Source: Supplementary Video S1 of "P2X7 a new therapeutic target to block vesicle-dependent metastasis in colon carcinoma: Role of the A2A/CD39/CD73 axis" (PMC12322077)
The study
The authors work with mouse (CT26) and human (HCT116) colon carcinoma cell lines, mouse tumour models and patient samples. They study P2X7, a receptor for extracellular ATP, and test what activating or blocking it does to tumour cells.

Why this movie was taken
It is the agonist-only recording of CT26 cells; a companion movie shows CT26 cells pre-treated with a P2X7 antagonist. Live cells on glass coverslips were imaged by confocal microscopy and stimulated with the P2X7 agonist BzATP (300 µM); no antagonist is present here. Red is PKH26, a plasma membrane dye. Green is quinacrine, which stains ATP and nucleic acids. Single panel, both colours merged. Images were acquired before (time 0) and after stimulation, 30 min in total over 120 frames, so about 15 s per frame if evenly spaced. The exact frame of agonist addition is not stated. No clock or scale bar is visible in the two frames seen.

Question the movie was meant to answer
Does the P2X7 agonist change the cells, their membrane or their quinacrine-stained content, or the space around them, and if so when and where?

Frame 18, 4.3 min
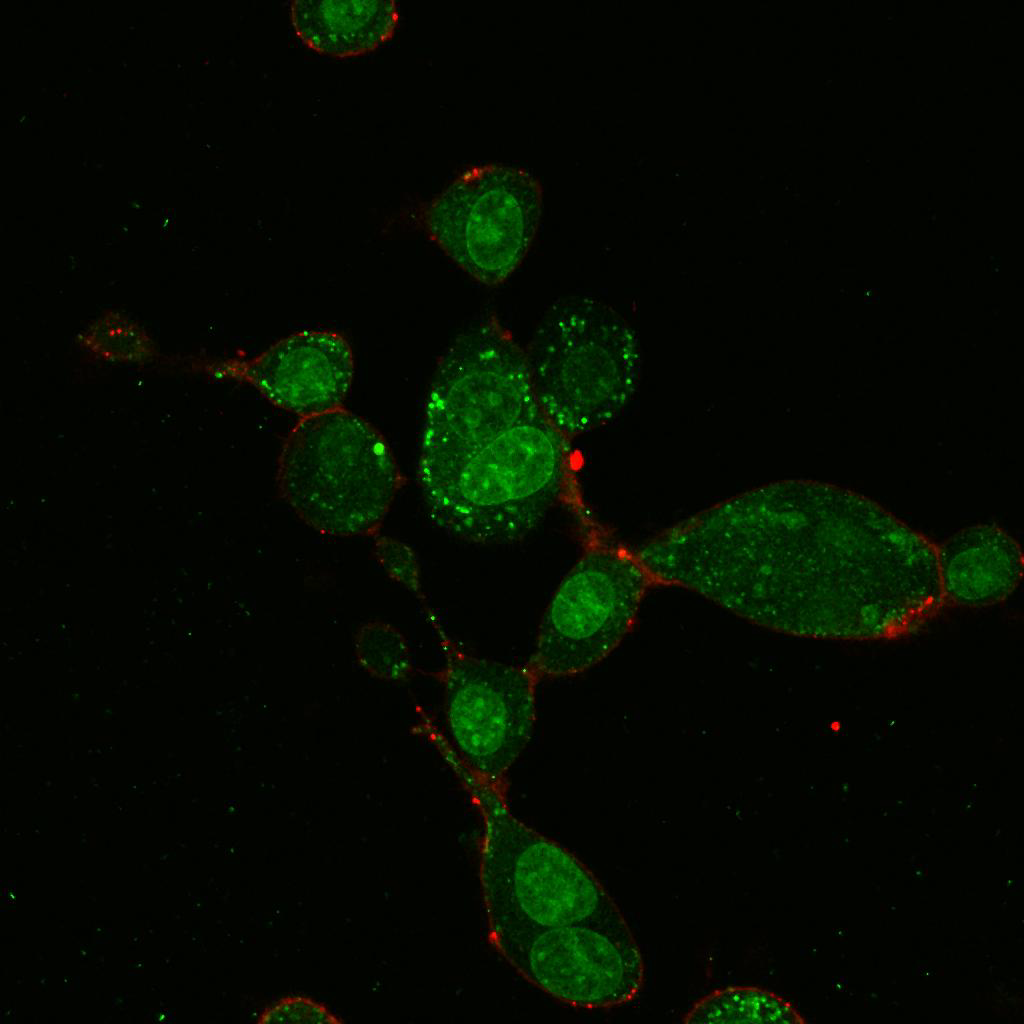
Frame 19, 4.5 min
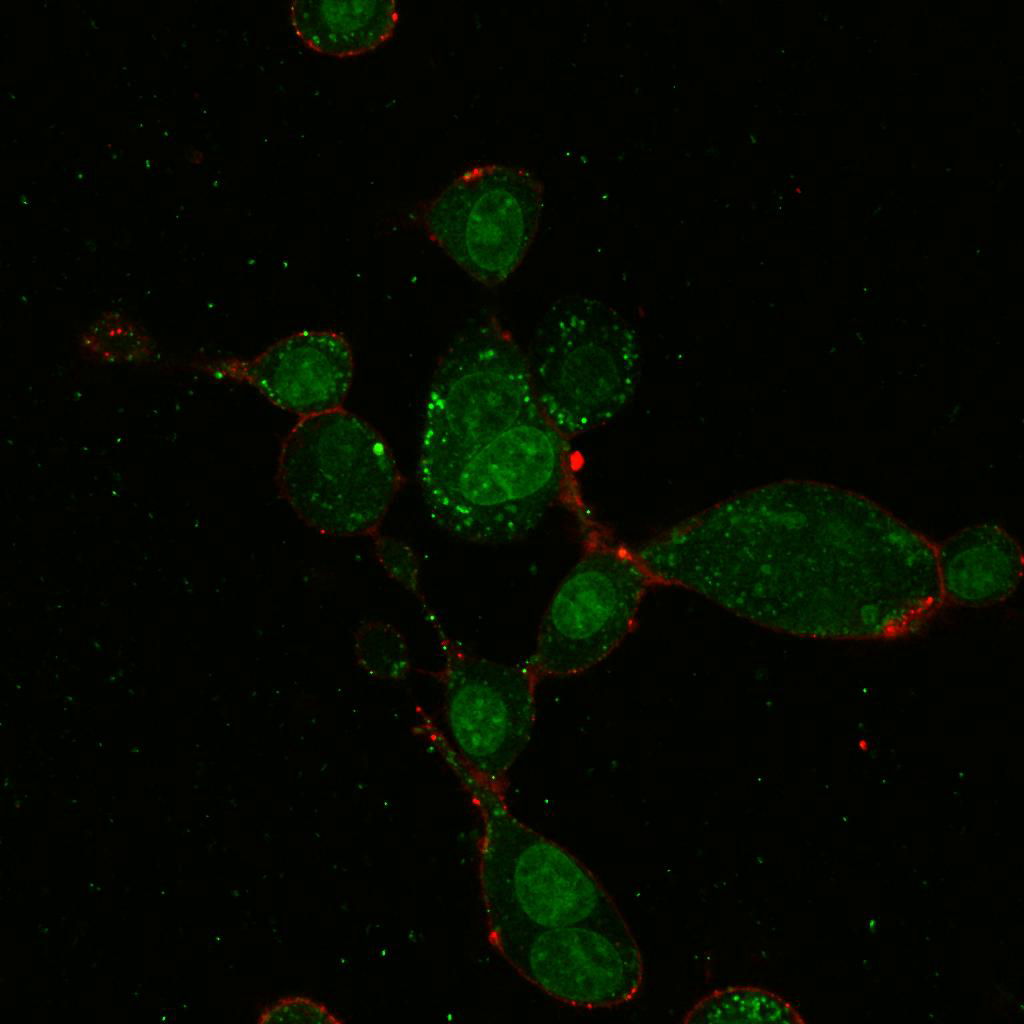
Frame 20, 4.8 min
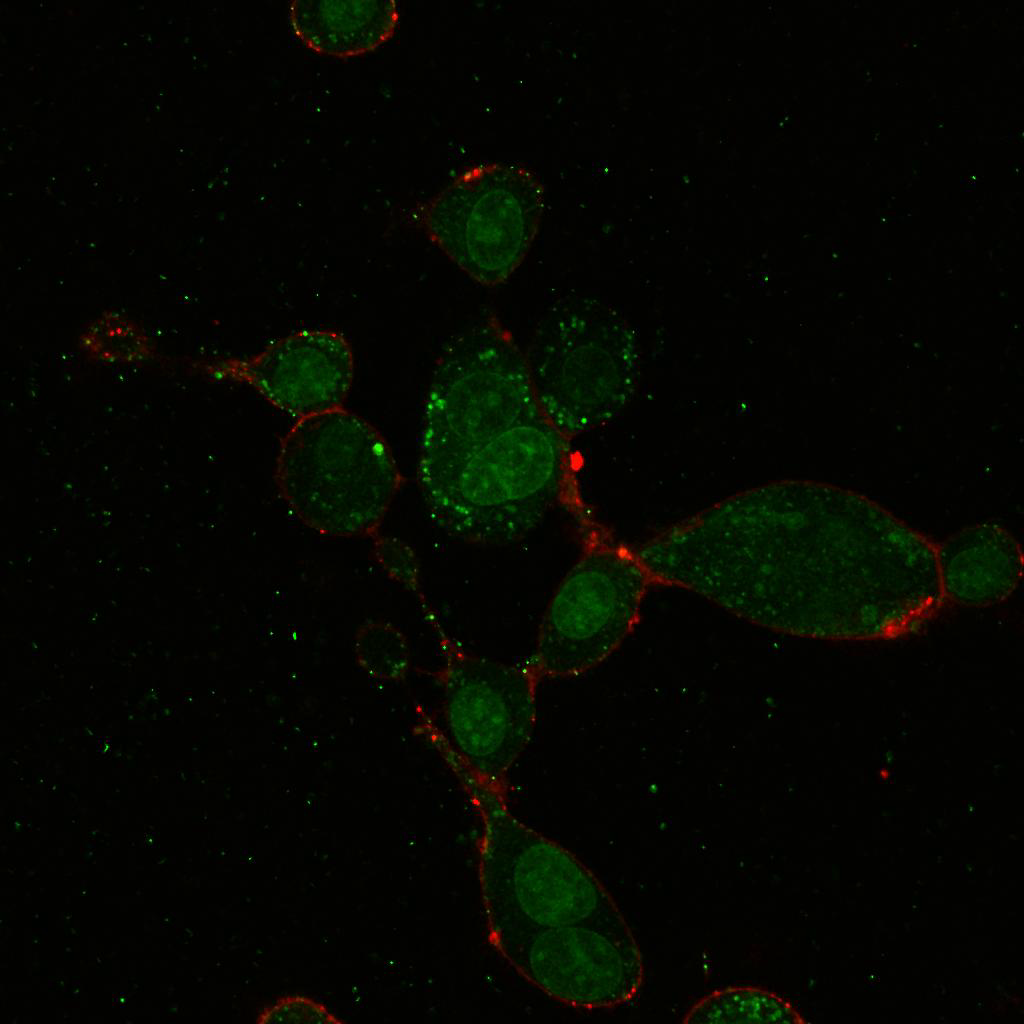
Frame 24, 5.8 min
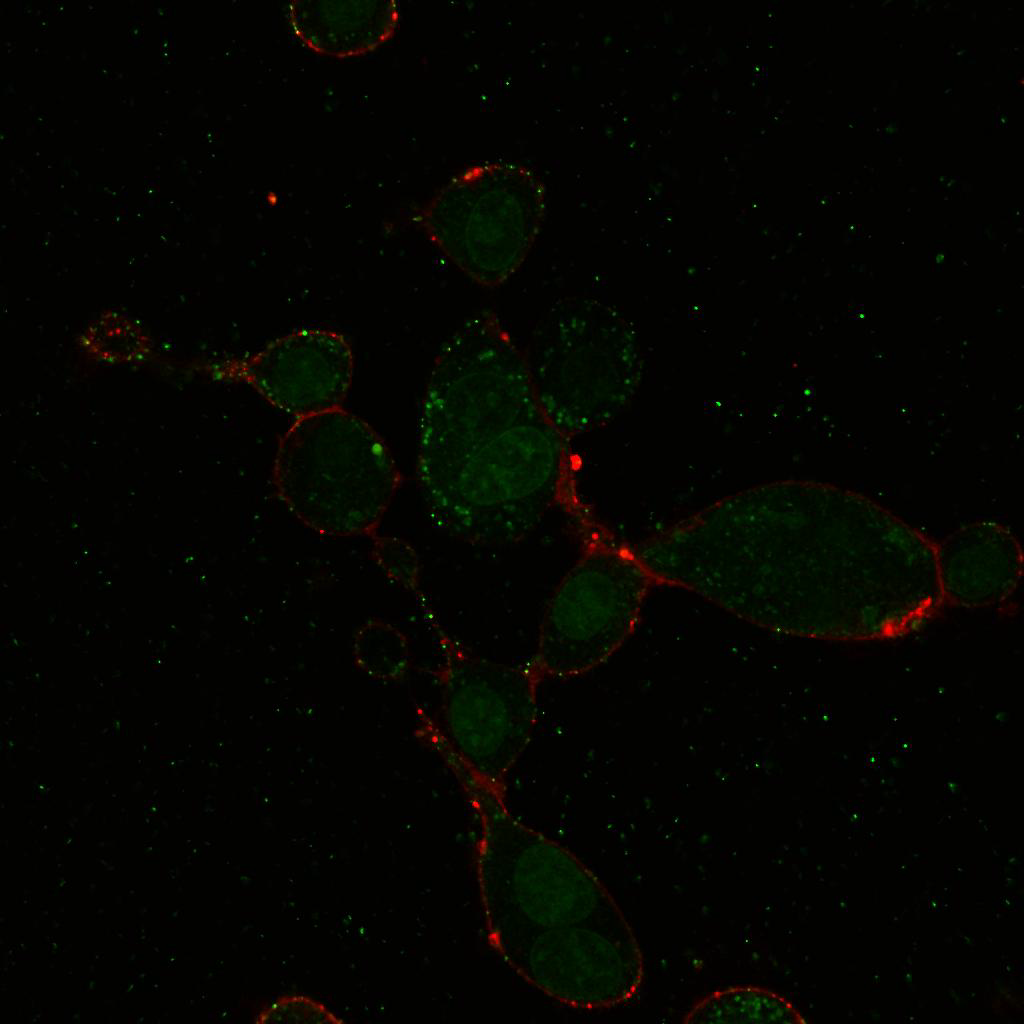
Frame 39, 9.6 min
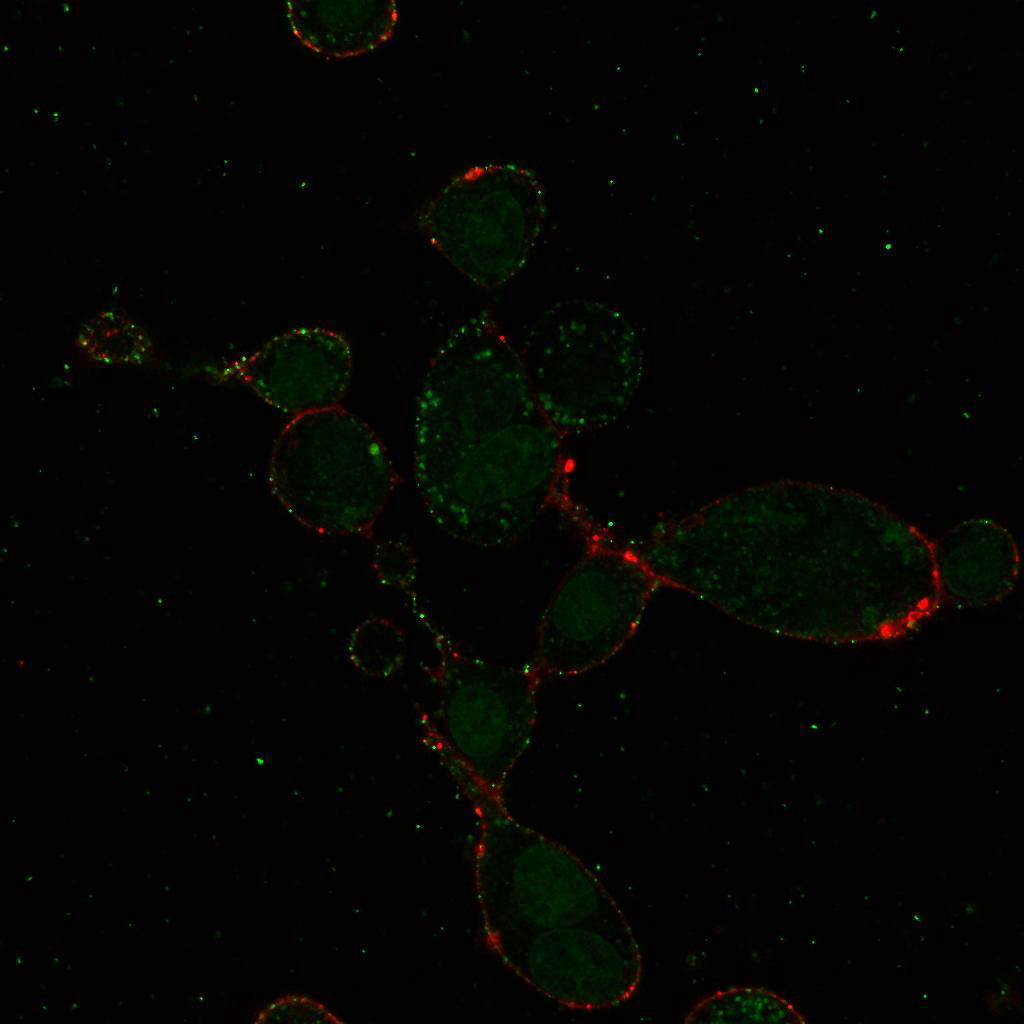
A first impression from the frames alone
Extracellular quinacrine particles appear, coarsen and then vanish as the cells regain dye. Seen: many fine specks enter at 4.0-4.3 min and peak near 6 min. By about 10-14 min fewer, larger, brighter particles remain, and they are almost absent by 16.1 min, without obvious PKH26 coats or enrichment beside cells. Inference: dye and nucleotide may assemble into precipitates or droplets that coalesce or ripen and later dissolve, returning free dye. ATP-containing vesicles would have to explain the coarsening, the missing membrane dye and the nearly simultaneous loss. Particles alone cannot explain the dye dip, because recovery begins while they are still present.

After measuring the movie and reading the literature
Glowing "vesicles" may be dye clumping with drug
In one film of colon cancer cells given a P2X7 drug, green specks without the cell-membrane dye appear across the whole field, coarsen and vanish within twelve minutes while the cells lose and regain the green dye, which fits temporary dye clumps better than shed vesicles, though no cell-free test was filmed.

No cell-free or vehicle movie exists, so what the specks are made of, and why they come and go, is untested. One measurement also contradicts part of my model (movie 3, below).

What is seen is clear. In the main movie specks are absent until frame 17, peak at 318 near 6 min, become fewer and larger (median signal 2.7-fold up by frame 55) and are gone by frame 66. Merging is not shown: total in-plane signal also rises, and specks cannot be tracked at 15 s. In ten sampled frames, 0-6 of up to 348 specks carry PKH26 signal, though the test detects red debris. They fill the field in about a minute.

All 11 measured cell regions lose quinacrine together and regain it together. Recovery begins while specks are abundant, as the first reader said. That alone does not exclude a shared dye pool, but neither does the overall correlation (r = -0.86) prove one.

The HCT116 movie gives the best support. There the membrane dye is FM4-64, the specks are mostly red, and 7 of 7 membrane patches reach their minimum in the same frame, one frame after the speck peak, then largely recover (r = -0.93). PKH26 in the CT26 movies instead drifts down without return.

The antagonist movie cuts both ways. With P2X7 blocked, 12 of 12 cell regions still lose quinacrine and large quinacrine aggregates arrive, so this dye loss did not need an unblocked receptor in that recording. But loss precedes any rise in small specks, and cells recover as specks increase (r = +0.76). The aggregates have mixed fates. In HCT116, quinacrine also drops early without specks, perhaps with an addition or setting change. Fewer small specks with antagonist, and a two-fold near-cell excess in HCT116, favour the authors.

I hold at about 70% that most main-movie specks are non-membrane dye assemblies, plausibly with BzATP, and at about 40% that they cause the cells' dye dip.

The paper shows the specks as vesicles at 0 and 5 min (Fig 1A,B); in what I read it does not report their coarsening, loss or dye coupling. Supplementary Fig 1 shows receptor function only. Its particle counts used ATP and pelleted samples, so vesicle release measured that way stands. Non-vesicular dye particles are known; an agonist-triggered, transient form with exchangeable dyes was not found. The decisive test is BzATP plus dye without cells.

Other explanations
1. P2X7-released ATP-containing vesicles (authors' reading), about 13% for the bulk of the specks. For: fewer small specks with antagonist; mild near-cell excess in movie 2 and at main frame 24; NTA counts in Fig 1C,E rise with agonist and fall with two antagonists. Against: no PKH26, coarsening, near-total loss in about 3 min, large aggregates with P2X7 blocked. NTA used 3 mM ATP and pelleted material, so it neither identifies nor excludes these specks. True vesicles may coexist.
2. Precipitate not involving a BzATP-dye complex (stock carrier, pH or salt jump, calcium-phosphate-nucleotide solid that takes up dye), about 15%. The movies cannot separate it from a BzATP-dye assembly.
3. Specks and quinacrine dip are separate effects of the addition (counter-ion or pH shift, quenching, permeability), about 50%; compatible with dye assemblies, but not with the sink. For: movie 3 timing; in movie 2 cell quinacrine falls 72 to 46 in one frame with no specks, with steps in background and sharpness, so possibly an addition, focus or setting change. Against: main-movie timing and the FM4-64 dip.
4. Display gain, focus, bleaching or splicing in the main movie, under 5%; bleaching does not reverse with overshoot.
5. Medium exchange clears the specks, about 10% for that step: loss takes about 10 frames; only dye-containing medium would refill cells; Methods state none.

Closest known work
Nearest: PMC12087298 (opened): PKH26 forms non-vesicular particles indistinguishable from labelled vesicles, giving false positives without vehicle controls. Same kind of error. Left as new: live appearance after an agonist is added, exchangeable dyes (quinacrine, FM4-64) instead of PKH26, coarsening and disappearance, and in 2 of 3 movies a matching dip of the cellular dye.
PMC13145352 (opened): dye-only controls for dyes including FM4-64 give particle-like background. Differs: static, no nucleotide.
PMC8599616 (opened): same recipe in melanoma cells (1 µM quinacrine, 1 µM PKH26, 500 µM BzATP, low-salt sucrose solution), specks read as vesicles; no dye-complex explanation in the passages read.
PMC3444318 (opened, limited passages): quinacrine fluorescence as an ATP-release readout, which a dye sink would confound.
PMC11323023 (abstract only): ATP coacervates with cationic peptides; different partner.
Ten searches gave no quinacrine-BzATP or FM4-64-BzATP assembly; they cover titles and abstracts of open papers only.

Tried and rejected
Rejected: frame-wide green rescaling, defocus, duplicate frames; fixed noise or tethered specks; PKH26-coated specks for the bulk; a front dimming cells in order (11 of 11 synchronous). Not shown: conserved coalescence (total flux rises); dissolution of large aggregates (fates mixed). Failed test: speck number does not explain the quinacrine dip in movie 3 (r = -0.72 during loss but +0.76 during recovery; loss begins before small specks increase). Movie 2 quinacrine drop at frame 16 comes without specks and with a step in background and sharpness. PKH26 is not perfectly stable: it declines steadily in both CT26 movies. Could not be run: cell-free, vehicle, detergent or membrane-marker tests.

